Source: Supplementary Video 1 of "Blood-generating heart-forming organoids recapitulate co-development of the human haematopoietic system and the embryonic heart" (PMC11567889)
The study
The authors grow organoids from human pluripotent stem cells. Cell aggregates are embedded in Matrigel and differentiated by timed WNT pathway modulation (CHIR, then IWP2), as for their earlier heart-forming organoids (HFOs), with added growth factors and cytokines to make a modified version called BG-HFO. In front view the paper describes an inner core, a ring-like myocardial layer containing cardiomyocytes, and an outer layer.

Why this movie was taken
It is part of the functional check of the heart tissue in BG-HFOs. One whole BG-HFO, probably from the hES3 NKX2.5-eGFP line (not stated for this movie), was loaded with Rhod-4, a calcium-sensitive dye that gets brighter when calcium rises, used to make contractions easier to see. Single greyscale panel, widefield fluorescence. No clock is printed and the frame interval is not given. Scale bar 500 µm.

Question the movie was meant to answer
Does the calcium signal or the tissue change over time, and if so where in the organoid and with what spatial and temporal pattern?

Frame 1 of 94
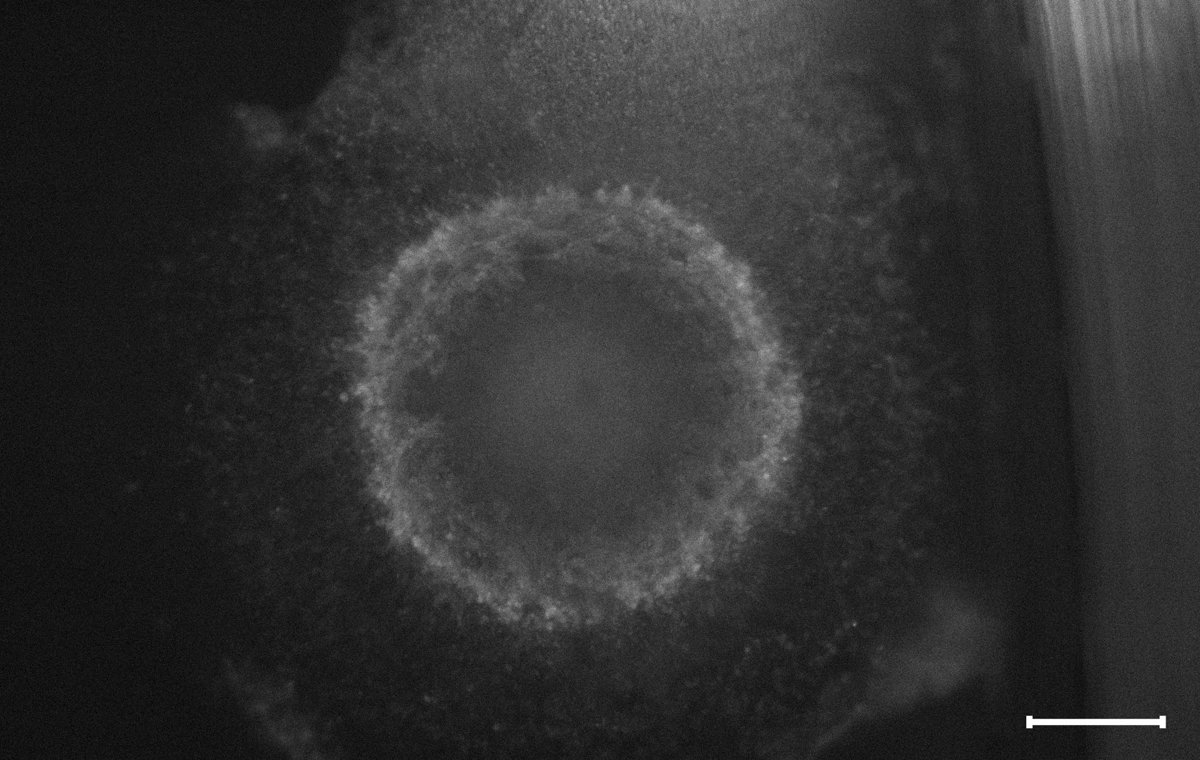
The organoid is a stem-cell-derived tissue built around a myocardial ring, here about 1.6 mm across, that separates an inner core from a loose outer layer. In cardiomyocytes generally, an action potential opens L-type calcium channels, and the entering calcium, with variable help from the sarcoplasmic reticulum in immature cells, binds troponin and drives contraction. SERCA and the sodium-calcium exchanger then clear it and the cell relaxes. Gap junctions pass the depolarisation on, so a coupled ring with a pacemaking site should flash and shorten almost together, whereas poor coupling would give patchy or travelling signals. Rhod-4 tests this: cytosolic calcium should rise just before the tissue moves.

At this moment the ring carries the strongest Rhod-4 signal within the organoid, continuous around its circumference but grainy, as expected of densely packed cells, with strand-like tissue along its inner edge. The core is dim and diffuse, and the outer layer holds scattered faint points, probably individual cells or small clusters. Dye loading and tissue thickness also set brightness, so one frame cannot say whether the ring is resting or mid-transient; only a later rise or fall can.

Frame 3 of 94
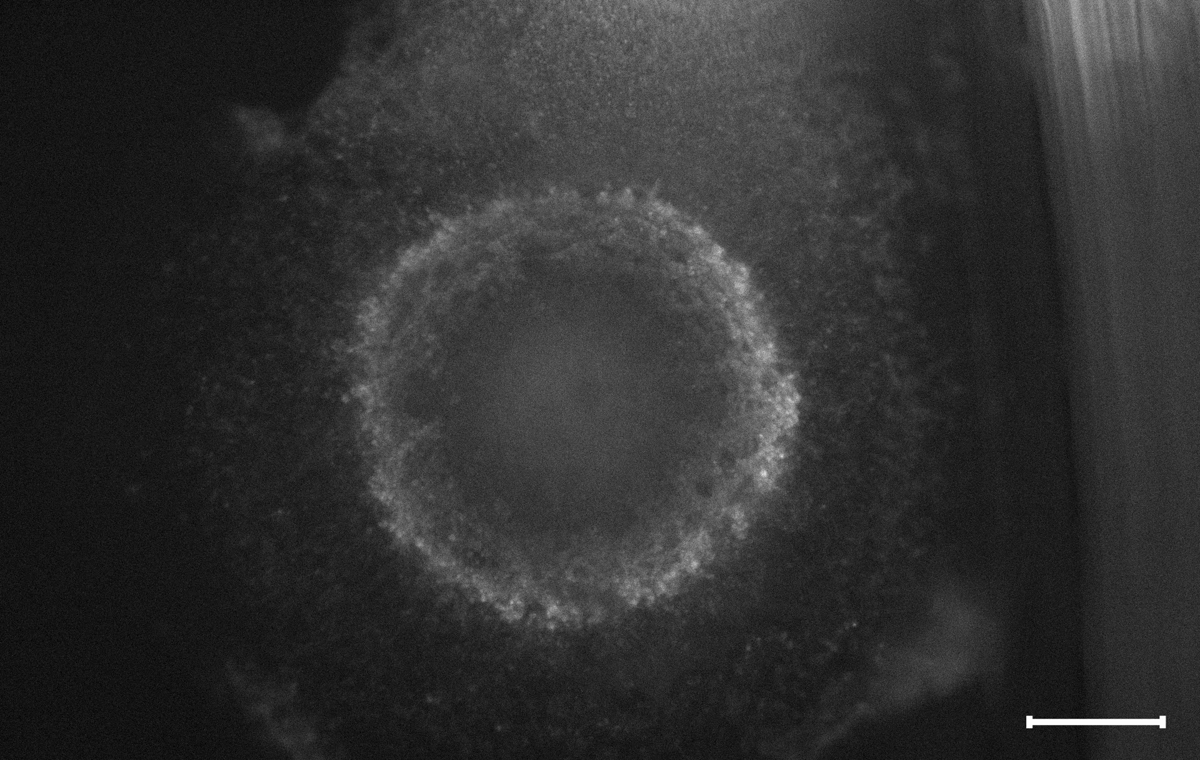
Calcium in the myocardial ring finishes rising and begins to fall within two frames, so the cardiomyocytes are active and the brightness is not just dye loading. Rhod-4 rises around the whole circumference at frame 2, gaining most along the arc facing the bright vertical edge beside the organoid (probably the dish wall), where individual grains sharpen. By the current frame, the opposite arc and its inner strands have dimmed below their frame 1 level, while the wall-facing arc stays bright. The core and outer layer scarcely change.

Frame 1 therefore caught the upstroke. The far arc was then already near its maximum and the wall-facing arc a little over halfway, and the far arc also falls first. It probably fired earlier, with conduction through gap junctions carrying activation to the wall side, although slower removal by SERCA and the sodium-calcium exchanger there could add to the lag. No discrete wavefront is seen.

The ring also contracts. Grains on the far and wall sides both move inward by about 12 µm between frames 1 and 2, and the far side has begun to move back by the current frame, as expected if calcium-bound troponin permits crossbridge cycling and then starts to unload. Because the grains themselves move, brightening alone does not explain the shift.

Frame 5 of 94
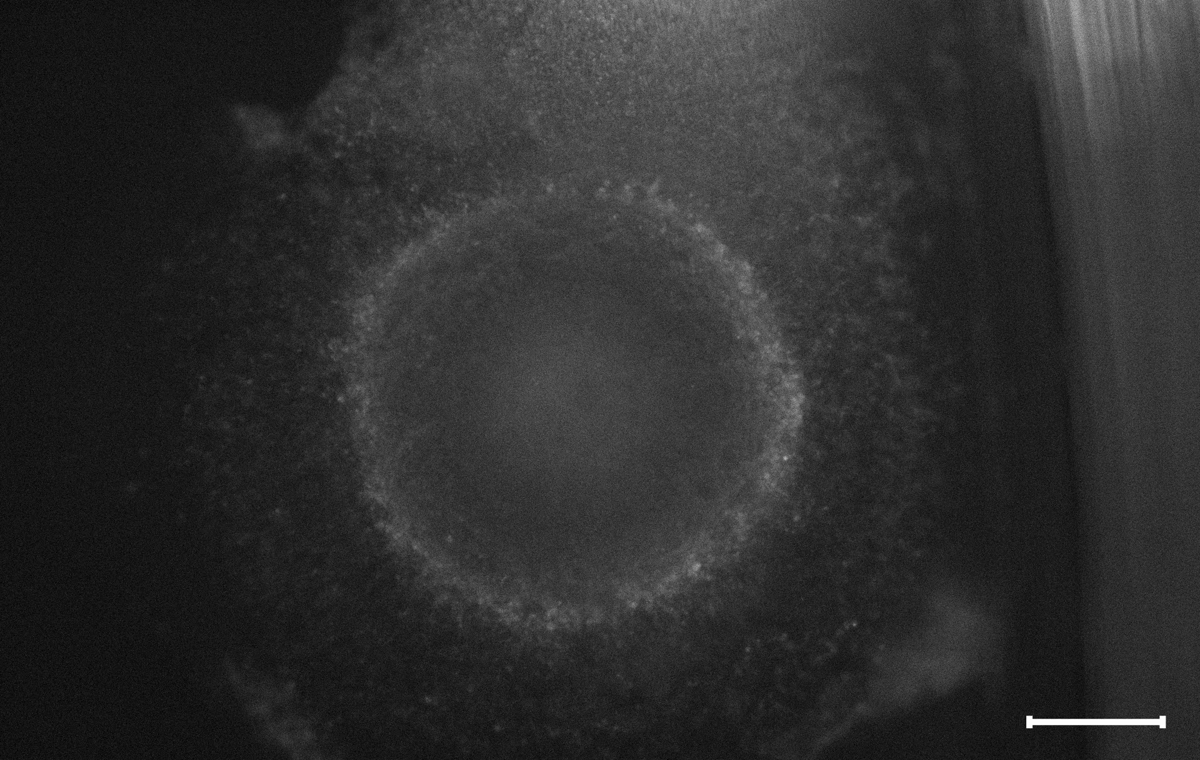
Calcium is now falling all around the myocardial ring, so the cardiomyocytes are well into the decay phase of a shared transient, with roughly a fifth of the rise left. The wall-facing arc, which had stayed bright, dims together with the rest, and the strands on the inner edge almost vanish, leaving a thinner, fainter rim. The outer layer holds steady and the core dims only slightly, so bleaching or a lamp change is unlikely, and the strong signal belongs to the contractile layer. SERCA and the sodium-calcium exchanger are probably returning cytosolic calcium to rest.

The ring relaxes at the same time: its grains move outward by about 12 µm on both the far and wall sides over these two frames, and the outer-layer tissue beside them moves out too. Relaxation and calcium fall together, as expected when troponin loses calcium and crossbridges detach.

The wall-facing arc is still among the brightest parts. It keeps a somewhat larger share of its rise than the far arc, consistent with later firing or slower recovery, and denser tissue or dye loading may contribute.

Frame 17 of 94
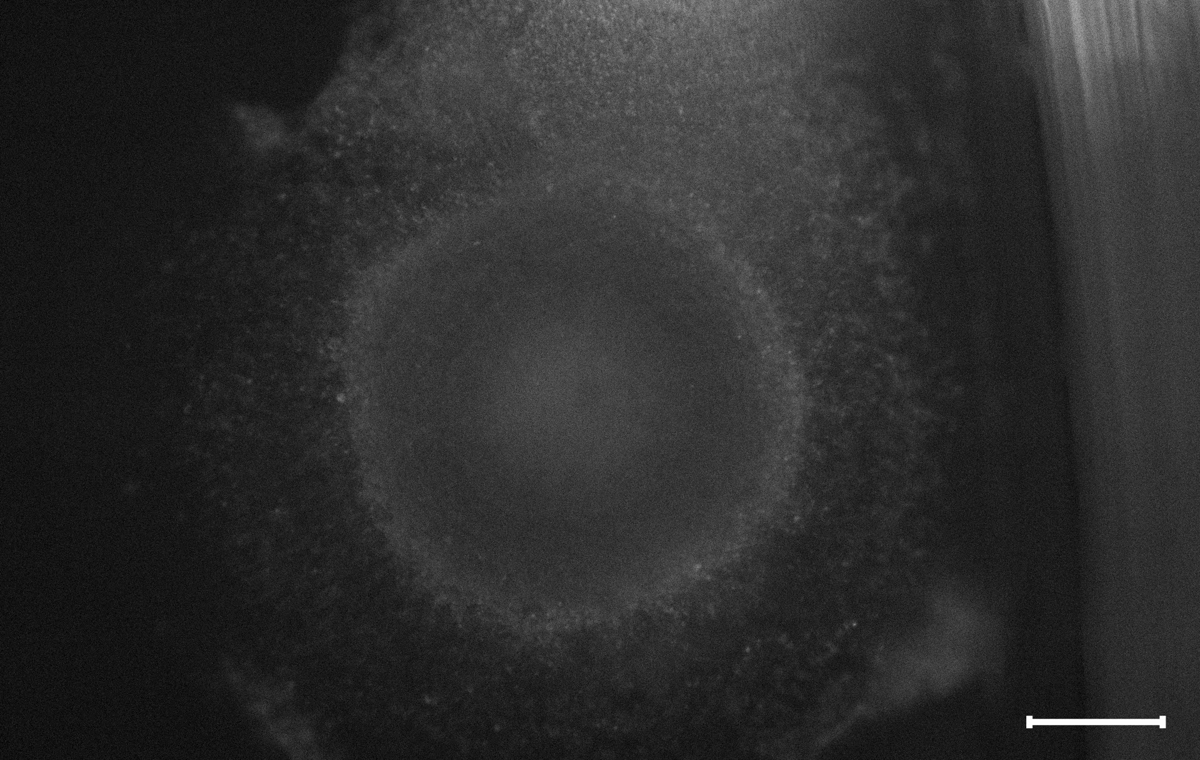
The cardiomyocytes have now cleared their calcium and the myocardial ring is resting between transients. Rhod-4 falls most steeply up to about frame 9, then levels off and stays low and even through frame 17, leaving a faint rim with a few bright grains. This fast-then-slow decline fits removal by SERCA and the sodium-calcium exchanger, which slows as cytosolic calcium nears its resting level. The core and outer layer stay steady, again arguing against bleaching. No part of the ring fires again during the plateau, so any pacemaking cells have not yet triggered another beat, perhaps because they are still slowly depolarising toward threshold.

One cell at the ring's outer edge, low on the wall-facing side, runs on a different clock. Its calcium starts to climb as the ring is emptying, stays high from about frame 8 to 12 and sinks toward background by frame 17, while the neighbouring muscle stays quiet. So slow a rise and plateau is unlike the ring's transient and suggests local store release or sustained entry, perhaps in a non-muscle cell.

The ring's outline barely shifts, consistent with relaxed muscle. At rest the wall-facing arc is only modestly brighter than the opposite one, so denser tissue or dye loading explains just part of its earlier excess, and a later or larger transient there probably explains the rest.

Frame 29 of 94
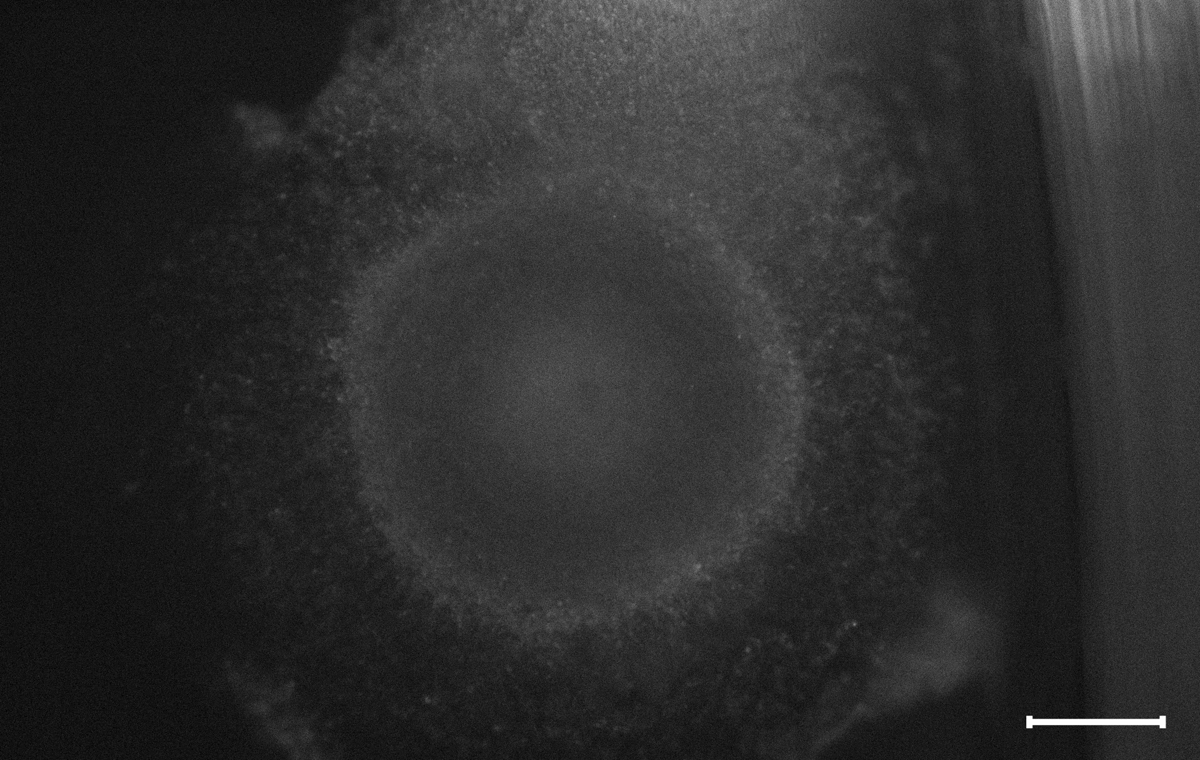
The myocardial ring stays at rest, with low, even Rhod-4 and a steady outline, so its cardiomyocytes still hold calcium low between beats and no coordinated transient begins.

A few cells at the ring's outer edge, on the side away from the wall, do raise their calcium. A single cell flares first, brightest around frame 18. A small cluster next to it brightens at frame 19, peaks at frame 20 and fades gradually to near background by frame 29, without moving and without lighting the neighbouring ring. The cluster takes about three frames to lose half its signal, nearly twice as long as the ring did. The rapid rise and slower fall suggest local calcium release or entry followed by pumping out. These may be non-muscle cells of the outer layer using store-release signals, or cardiomyocytes poorly coupled to the ring; a few cells could also supply too little current to excite the larger resting tissue. Their identity cannot be read from Rhod-4.

The single cell and the cluster fire a frame or two apart, so a diffusing messenger could link them, but chance timing would look the same. The lone cell on the wall side has meanwhile faded fully, so independent flashes are not confined to one side of the ring.

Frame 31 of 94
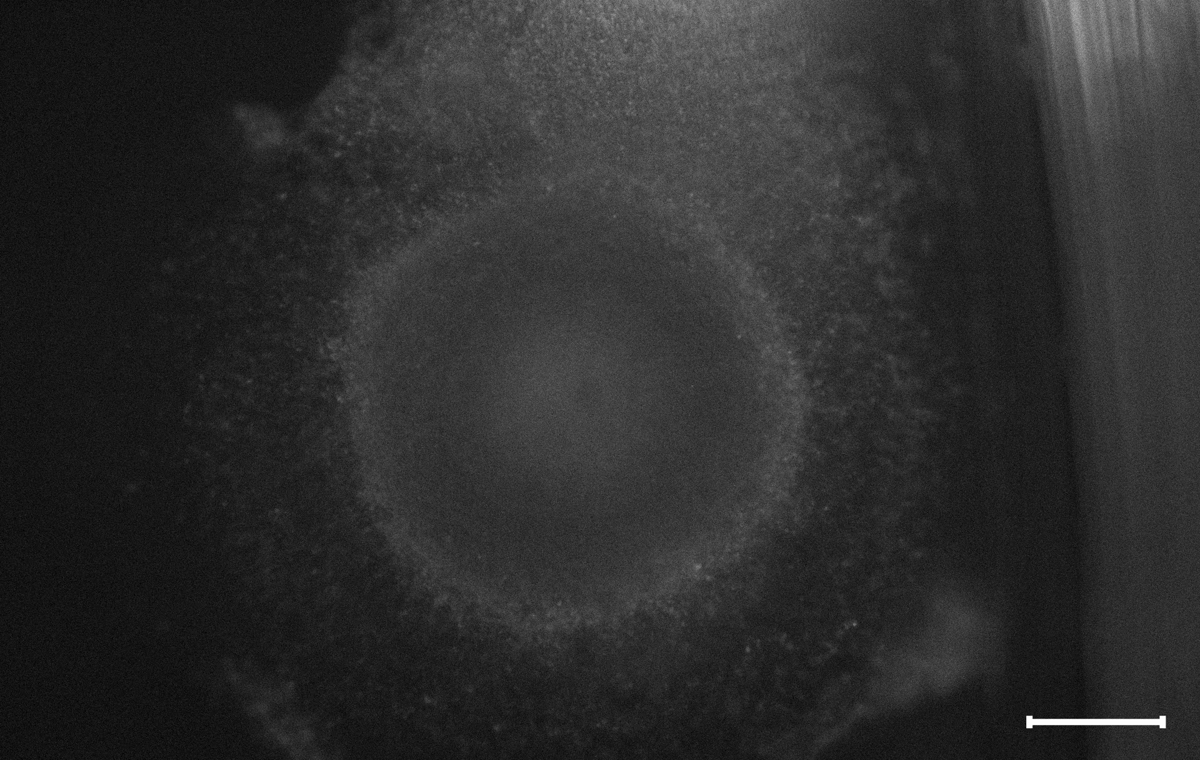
The myocardial ring is still at rest, and its cardiomyocytes keep cytosolic calcium low. Rhod-4 stays level around the whole circumference over these two frames, including the arc away from the wall, and the outline does not move. Only the last glow of the small outer-edge cluster goes on fading.

The cluster's flash has thus died away without drawing the ring into a beat, which argues against it acting as a trigger. Any pacemaking cells are presumably still below threshold. A slow depolarisation would be largely invisible to Rhod-4 until enough calcium channels open, so a quiet calcium signal does not show that the membrane is quiet.

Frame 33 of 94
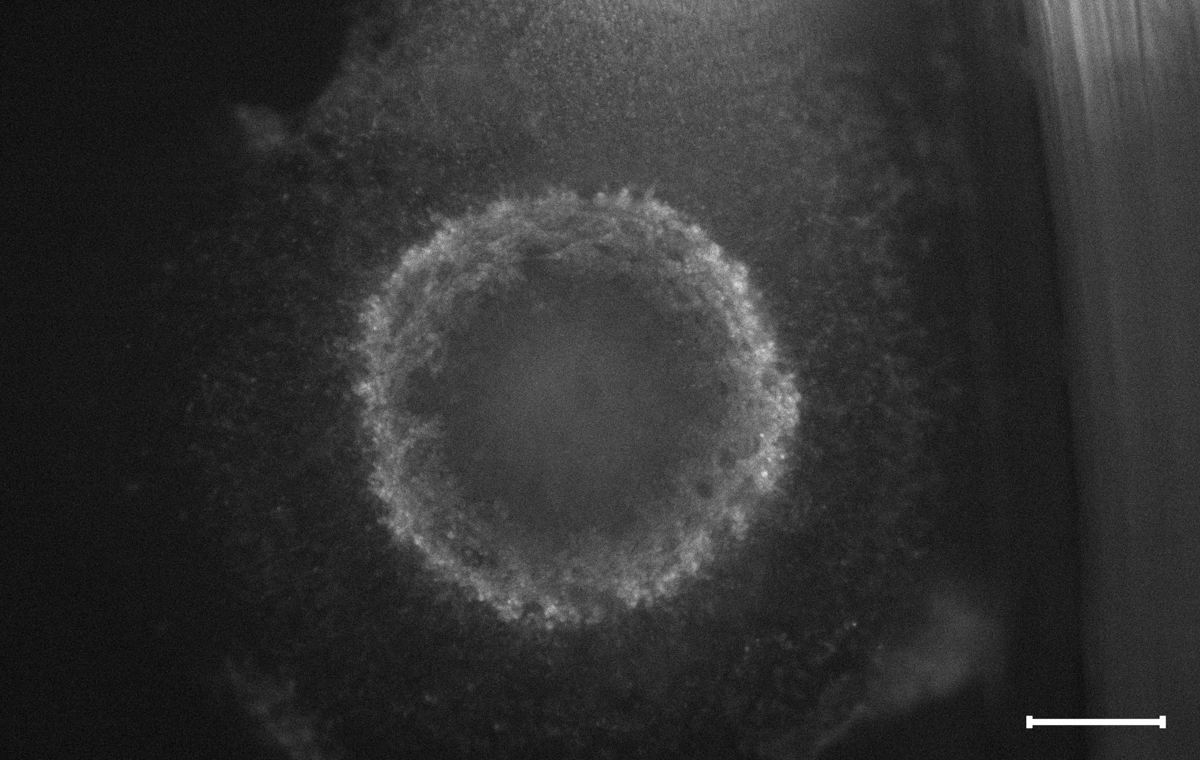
The myocardial ring fires a second transient from a flat baseline. Rhod-4 jumps around the whole circumference in one frame and climbs to a peak in the next. The core gains only about a tenth, smoothly and in step with the ring, probably as out-of-focus light from the muscle. So rapid a rise fits an action potential opening calcium channels, perhaps adding sarcoplasmic reticulum release. Near-simultaneous recruitment indicates that the cardiomyocytes are electrically coupled, probably through gap junctions.

The arc away from the wall makes about three-quarters of its rise in the first frame and the wall-facing arc only about a third. The stretches between them are intermediate on both sides, as if activation spreads both ways around the ring from the far side, although no discrete wavefront is resolved. The first transient had the same order.

The ring tightens again. At the first frame the far side has moved inward by only about 5 µm and the wall side by about 2 µm; at the peak they have moved about 19 and 15 µm, narrowing the ring by some two per cent. Shortening thus lags calcium, probably because troponin must bind it before crossbridges build force. Outer-layer tissue is pulled inward too, so it is mechanically attached to the muscle.

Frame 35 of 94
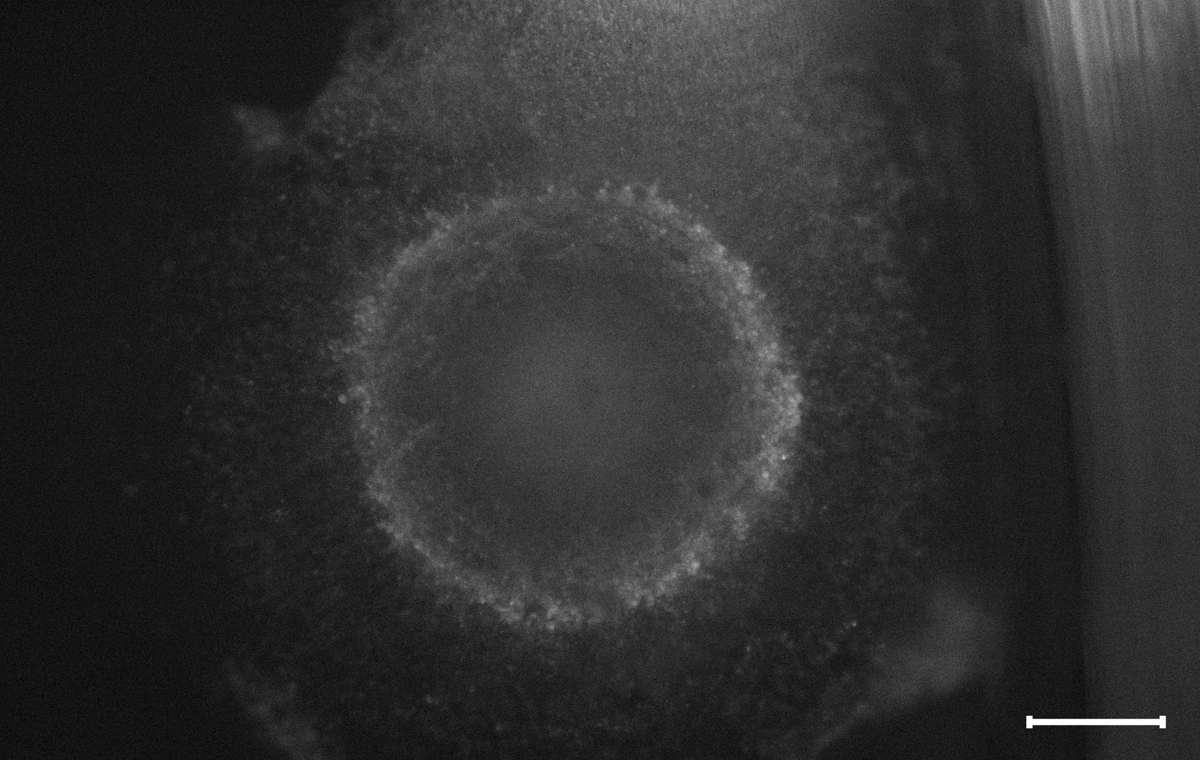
The cardiomyocytes are already clearing the second transient, and the ring is beginning to relax. Rhod-4 falls around the whole circumference, modestly at first and then steeply. The arc away from the wall and the inner-edge strands fade most, while the wall-facing arc stays brightest, repeating the first beat's order. Because the far arc made much of its rise first and now falls first, a small activation delay probably explains part of the lag. The far arc's lead looks larger in the fall than in the rise, so slower calcium removal or a longer transient on the wall side probably contributes too.

The ring's outer edge moves outward, most clearly on the far side, mainly in the last frame, after calcium had started to drop. That order fits troponin losing calcium and crossbridges detaching as SERCA and the sodium-calcium exchanger lower cytosolic calcium.

The single cell just outside the far arc, which flared around frame 18, brightens again as the ring dims, reaching its full flare in the current frame. It was dark at the ring's peak, so it does not fire with the muscle; it could be following its own rhythm or responding to the contraction.

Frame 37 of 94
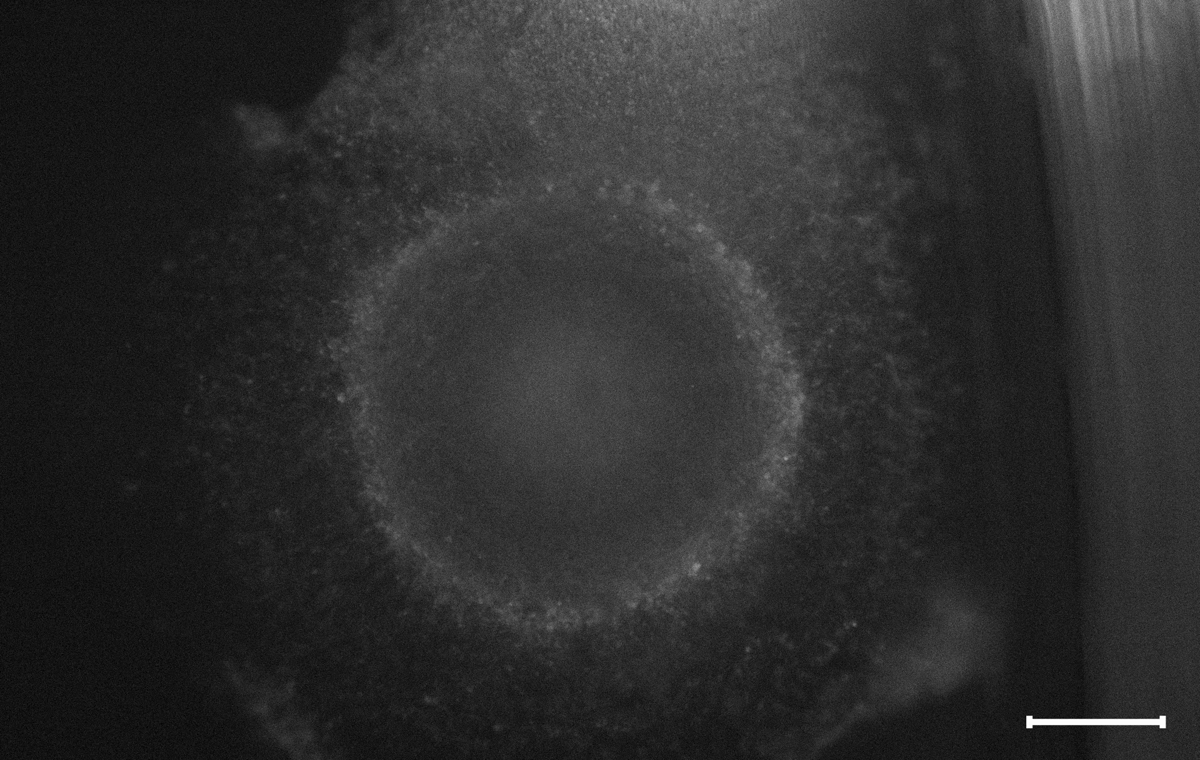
The cardiomyocytes continue to clear calcium from the second transient, and the whole myocardial ring is approaching its resting level. Rhod-4 falls in both frames: the inner-edge strands are largely lost, the arc away from the wall becomes a faint haze, and the wall-facing arc keeps the strongest remaining signal. The core changes only slightly, so the loss belongs mainly to the muscle layer rather than to the lamp or dye.

The first beat had fallen to a similar level four frames after its brightest point, so calcium removal, probably by SERCA and the sodium-calcium exchanger, seems to follow a similar course from beat to beat. The two brightest points lie roughly 30 frames apart, but a single interval cannot establish a regular rhythm.

The ring also completes most of its remaining relaxation. Its far side moves out by about 5 µm and its wall side by about 7 µm, bringing both close to their resting place. Movement and calcium thus fall in parallel, as expected when the last crossbridges detach while calcium leaves troponin.

